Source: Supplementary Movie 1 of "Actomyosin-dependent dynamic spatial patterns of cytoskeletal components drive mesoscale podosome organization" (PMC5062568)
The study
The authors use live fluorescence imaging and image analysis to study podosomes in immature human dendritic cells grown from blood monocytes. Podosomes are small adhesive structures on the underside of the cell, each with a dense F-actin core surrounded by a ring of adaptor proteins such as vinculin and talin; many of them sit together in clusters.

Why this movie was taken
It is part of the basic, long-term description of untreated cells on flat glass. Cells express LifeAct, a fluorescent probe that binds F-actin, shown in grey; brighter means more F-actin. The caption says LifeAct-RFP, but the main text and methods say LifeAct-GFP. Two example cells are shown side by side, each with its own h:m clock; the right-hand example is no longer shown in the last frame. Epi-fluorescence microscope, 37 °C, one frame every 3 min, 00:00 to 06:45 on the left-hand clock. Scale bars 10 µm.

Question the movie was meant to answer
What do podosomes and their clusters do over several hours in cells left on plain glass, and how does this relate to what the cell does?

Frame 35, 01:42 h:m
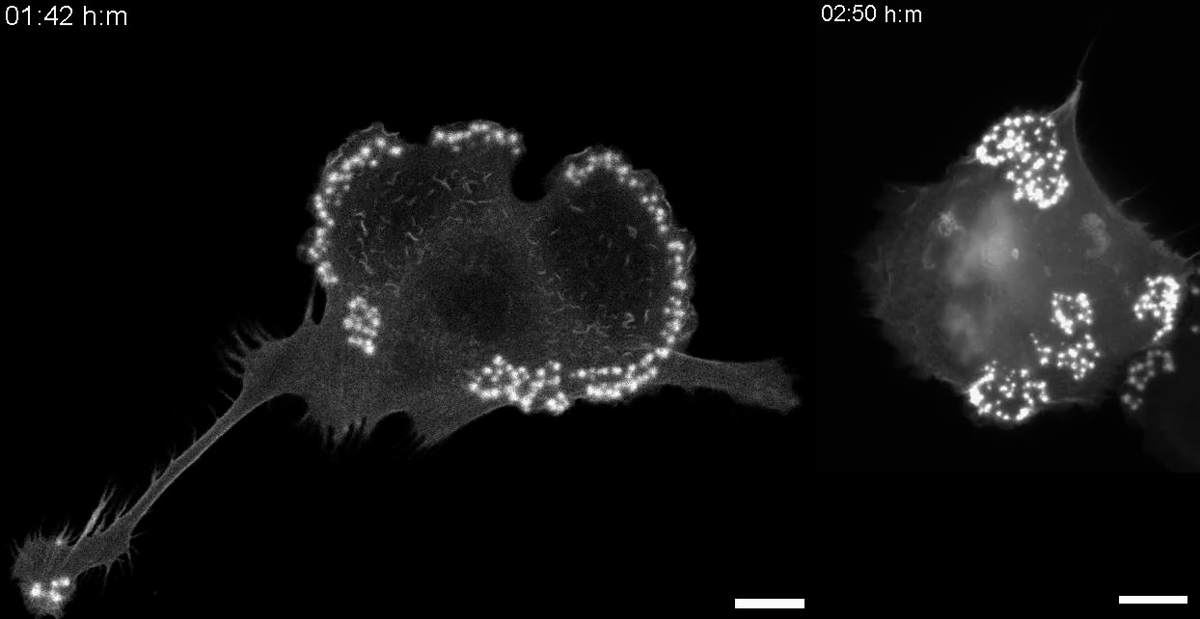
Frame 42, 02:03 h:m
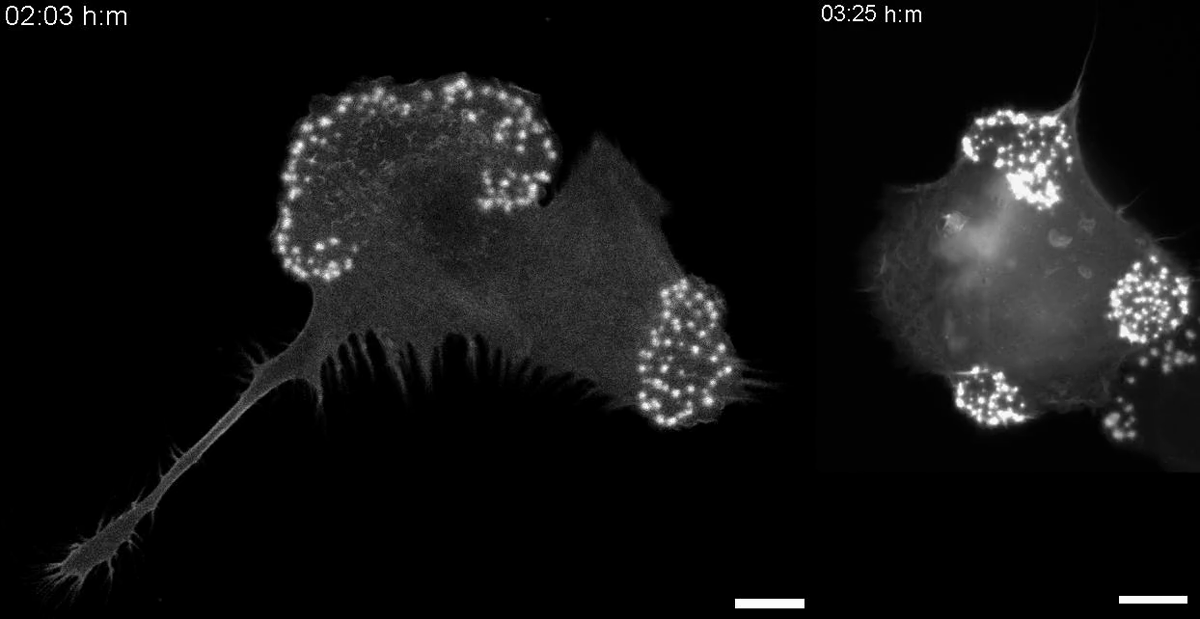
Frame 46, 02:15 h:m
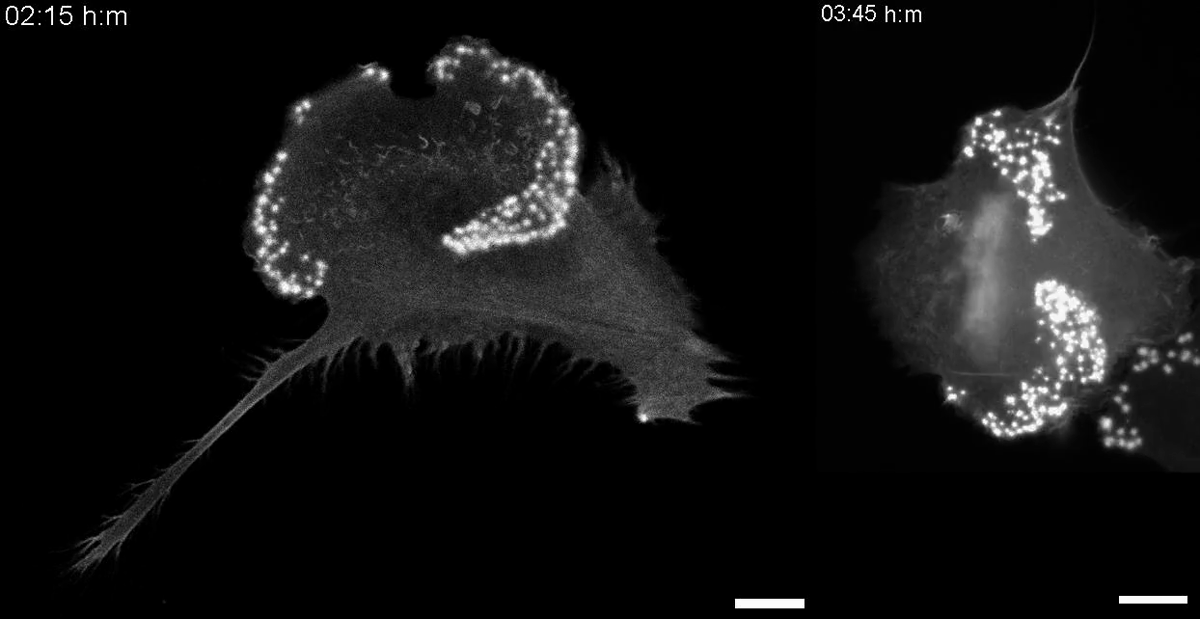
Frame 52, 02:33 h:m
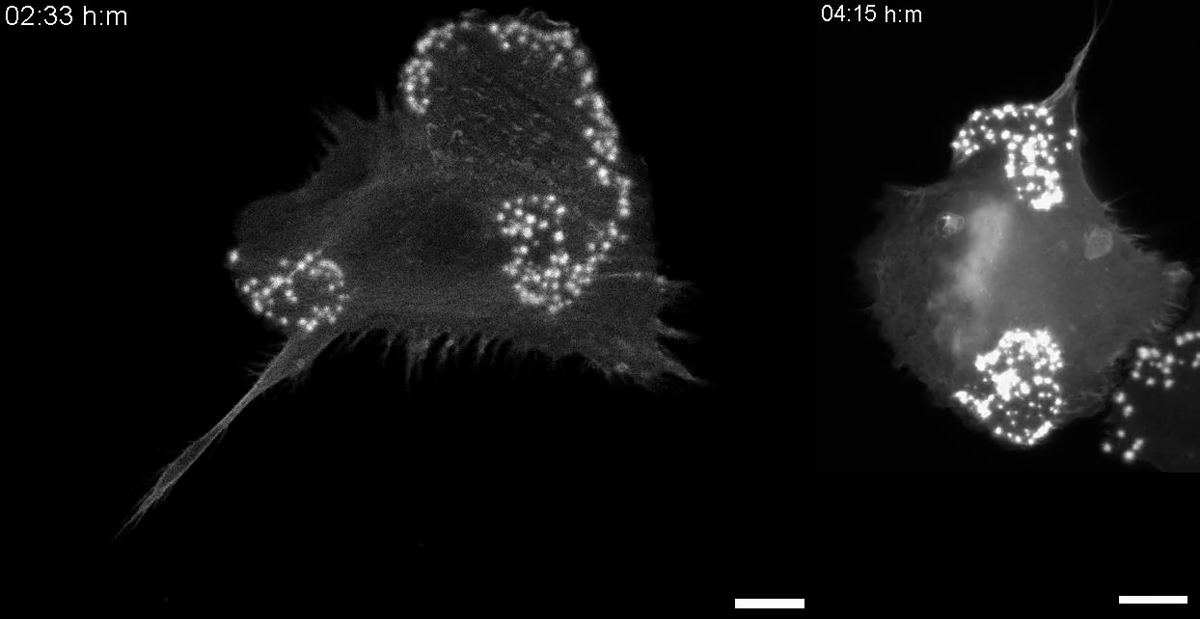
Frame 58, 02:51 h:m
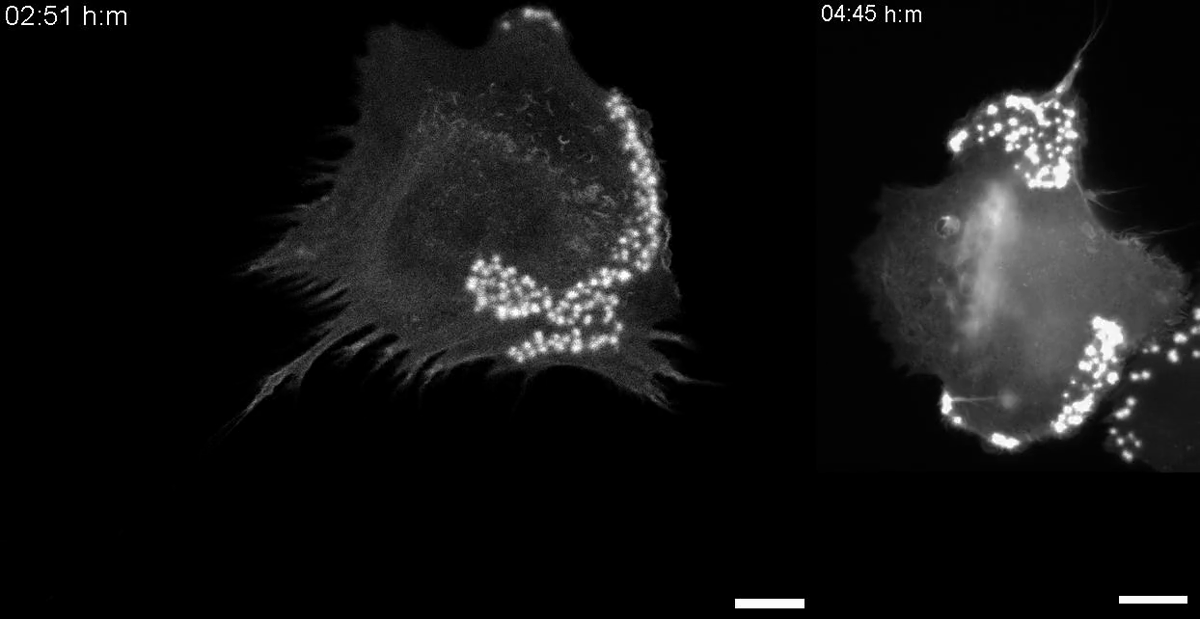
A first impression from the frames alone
A podosome arc broken at a cleft curls at its free end and travels around the cell like a spiral-wave fragment. Frames: after the arc breaks beside the cleft (frames 35-42), its free inner end curls back into the body (42-43), thickens (46-47), hollows (51-52), branches (58) and stays a hook or strand through frame 74. Over the same period the arc's outer part loses cores on the upper-left margin and is retained or gained on the right and then lower-right margin, so the podosome zone processes around the body in one direction. Established: in excitable media, a wave broken at an obstacle can curl at its free end. Inference: the podosome field may behave as a travelling excitable front with a phase singularity at the hook. The notes describe rings, hollowing and shifts between sides, but not a persistent free end or one-way circulation.

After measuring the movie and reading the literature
Podosome arc with a hooked end inside cell
In one dendritic cell a line of adhesive actin dots along the cell edge kept a hooked inner end near the nucleus for about an hour and a half, and the measurements showed no sustained spiral-like turning.

This is one hook in one of the two cells of the main movie, with none seen in the three other movies viewed. Its cause is untested.

The left cell first builds a podosome ring that expands until it lines the margin. A cleft divides the upper margin. Podosomes on the right lobe disappear around frames 38-46, while the arc on the left lobe keeps an inner end that, from frame 42, extends past the cleft apex beneath the cell body. It thickens, hollows, branches and lasts, with short breaks, to frame 74, then collapses into a central cluster. This part of the first reader's description is right.

Sustained one-way circulation is not. The mean core angle drifts counter-clockwise to frame 45, though weakly because cores are then spread almost evenly, turns clockwise by 147 degrees in 42 minutes, and stalls. Angular shifts over the whole interval have no net direction. The tip stays within a few micrometres and its bearing from the nuclear shadow swings back and forth, net -12 degrees. That bearing is noisy and does not directly measure the front turning about its own tip. Still, less than half a turn followed by a stall is unlike spiral dorsal ruffles, which turn every 5-10 minutes.

The outer arc accompanies the moving edge: podosome-bearing margin advances relative to bare margin in 35 of 41 frames, and occupancy correlates best with edge motion 3-6 minutes earlier. That correlation is broad and has no null, and at frames 61-75 the contrast is small. The inner end stays near the nuclear shadow but the strand crosses it at times, so the nucleus as an anchor is inferred.

Some results favour a travelling front. At frames 35-60 new zones entered long-vacated ground, 14-16 frames against 3. Persistent motion gives the same, and the effect nearly vanishes at 61-75 and reverses later. Cores mostly do not stay within 0.5 micrometres between frames, which fits turnover but does not exclude transport.

The area enclosed by the arc has more fine F-actin texture in 38 of 42 frames, though not in all early frames and without being darker. This hints at a distinct territory, as in Dictyostelium waves with open ends and horseshoes, the nearest paper opened. What is left as new is a podosome arc whose interior end lasts about 93 minutes in one dendritic cell.

Fig. 1a of the source paper shows this cell up to about the start of the hook and the text mentions only striking rearrangements. The finding is a real single example of a known kind of pattern, not evidence of a spiral wave.

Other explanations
1. Spiral-wave fragment (about 0.08). For: a real free end; one clockwise leg of 147 deg; by eye the strand next to the tip also tilts clockwise between f46 and f56 (a check images). During f35-60 newly entered ground had been podosome-free for a median 14-16 frames, against 3 for adjacent ground not entered, as a refractory front would give. Against: less than half a turn in 42 min, then a stall; no net turn of the tip about the nucleus; the age effect nearly vanishes at f61-75 (8 vs 6) and reverses at f81-130 (2 vs 12). Persistent motion alone also gives the age effect.
2. Travelling front without spiral rotation, excitable or bistable (about 0.25). For: the ring that expands to the margin at f17-25, a free end, the age effect at f35-60. Missing: activator or inhibitor reporter, faster frames. It may act together with edge-following, and the present data do not separate the two well.
3. Cores carried bodily by flow (about 0.08). 22% of cores have a core within 0.5 um after 3 min, against 11% for shifted controls. This fits turnover, but would also fit cores that move more than 0.5 um, so transport is not excluded.
4. Artefact or two overlapping cells (about 0.04). No spliced frames. The right dark oval at 36-40 shrinks and vanishes with its surrounding arc, so by eye it is not a second nucleus; overlap of lobes was not measured.

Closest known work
Nearest opened: PMC3199247 (passages read). Dictyostelium actin waves separate an inner territory from an external area, can have open ends, open into a horseshoe, and the inner territory can circulate with about a 5 min period. Same: arc around a territory, free ends, opening at one side. Left as new: the arc is made of podosomes, in a dendritic cell, and its interior end lasts about 93 min (f43-74) without periodic circulation, in one cell.
PMC4289068 (passages read): circular dorsal ruffles rarely form spirals (5-10 min per turn, eight turns in one case), stall near edges, split into arcs and usually avoid the nucleus. Differs: repeated rotation, absent here; dorsal ruffles.
PMC4370635 (passages read): podosome-like ventral rosettes expand as waves and merge with the edge. Differs: carcinoma cells, minutes, no hook.
PMC1885947 (passages read): podosomes stabilise the leading edge of dendritic cells; half-life 30 s to 5 min. Differs: no arc described in the passages read.
PMC3206032 (passages read): adhesive F-actin waves, stated to be unrelated to podosomes.
PMC5765046 (passages read): rosette fission; nothing on free-ended arcs in the passages returned.
PMC10202956 (opened, no match for the words searched): abstract models waves inside podosome clusters.

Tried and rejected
First angular kymograph counted tail spikes as cores, discarded; second cut the top 28 rows, mean angle redone. Net turning of the tip about the nucleus was sought and not found; no case of known rotation was available as a positive control for that tip measure, though the mean angle does detect the clockwise leg. The age (refractory-like) test was positive at f35-60, almost absent at f61-75 and reversed at f81-130, so it is not proof of excitability. A darker enclosed zone was tested and rejected, 21 of 42. A per-pixel gap histogram was dominated by short gaps of 1-2 frames and not used. A cell-shape-only or shuffled null for circulation was not run.

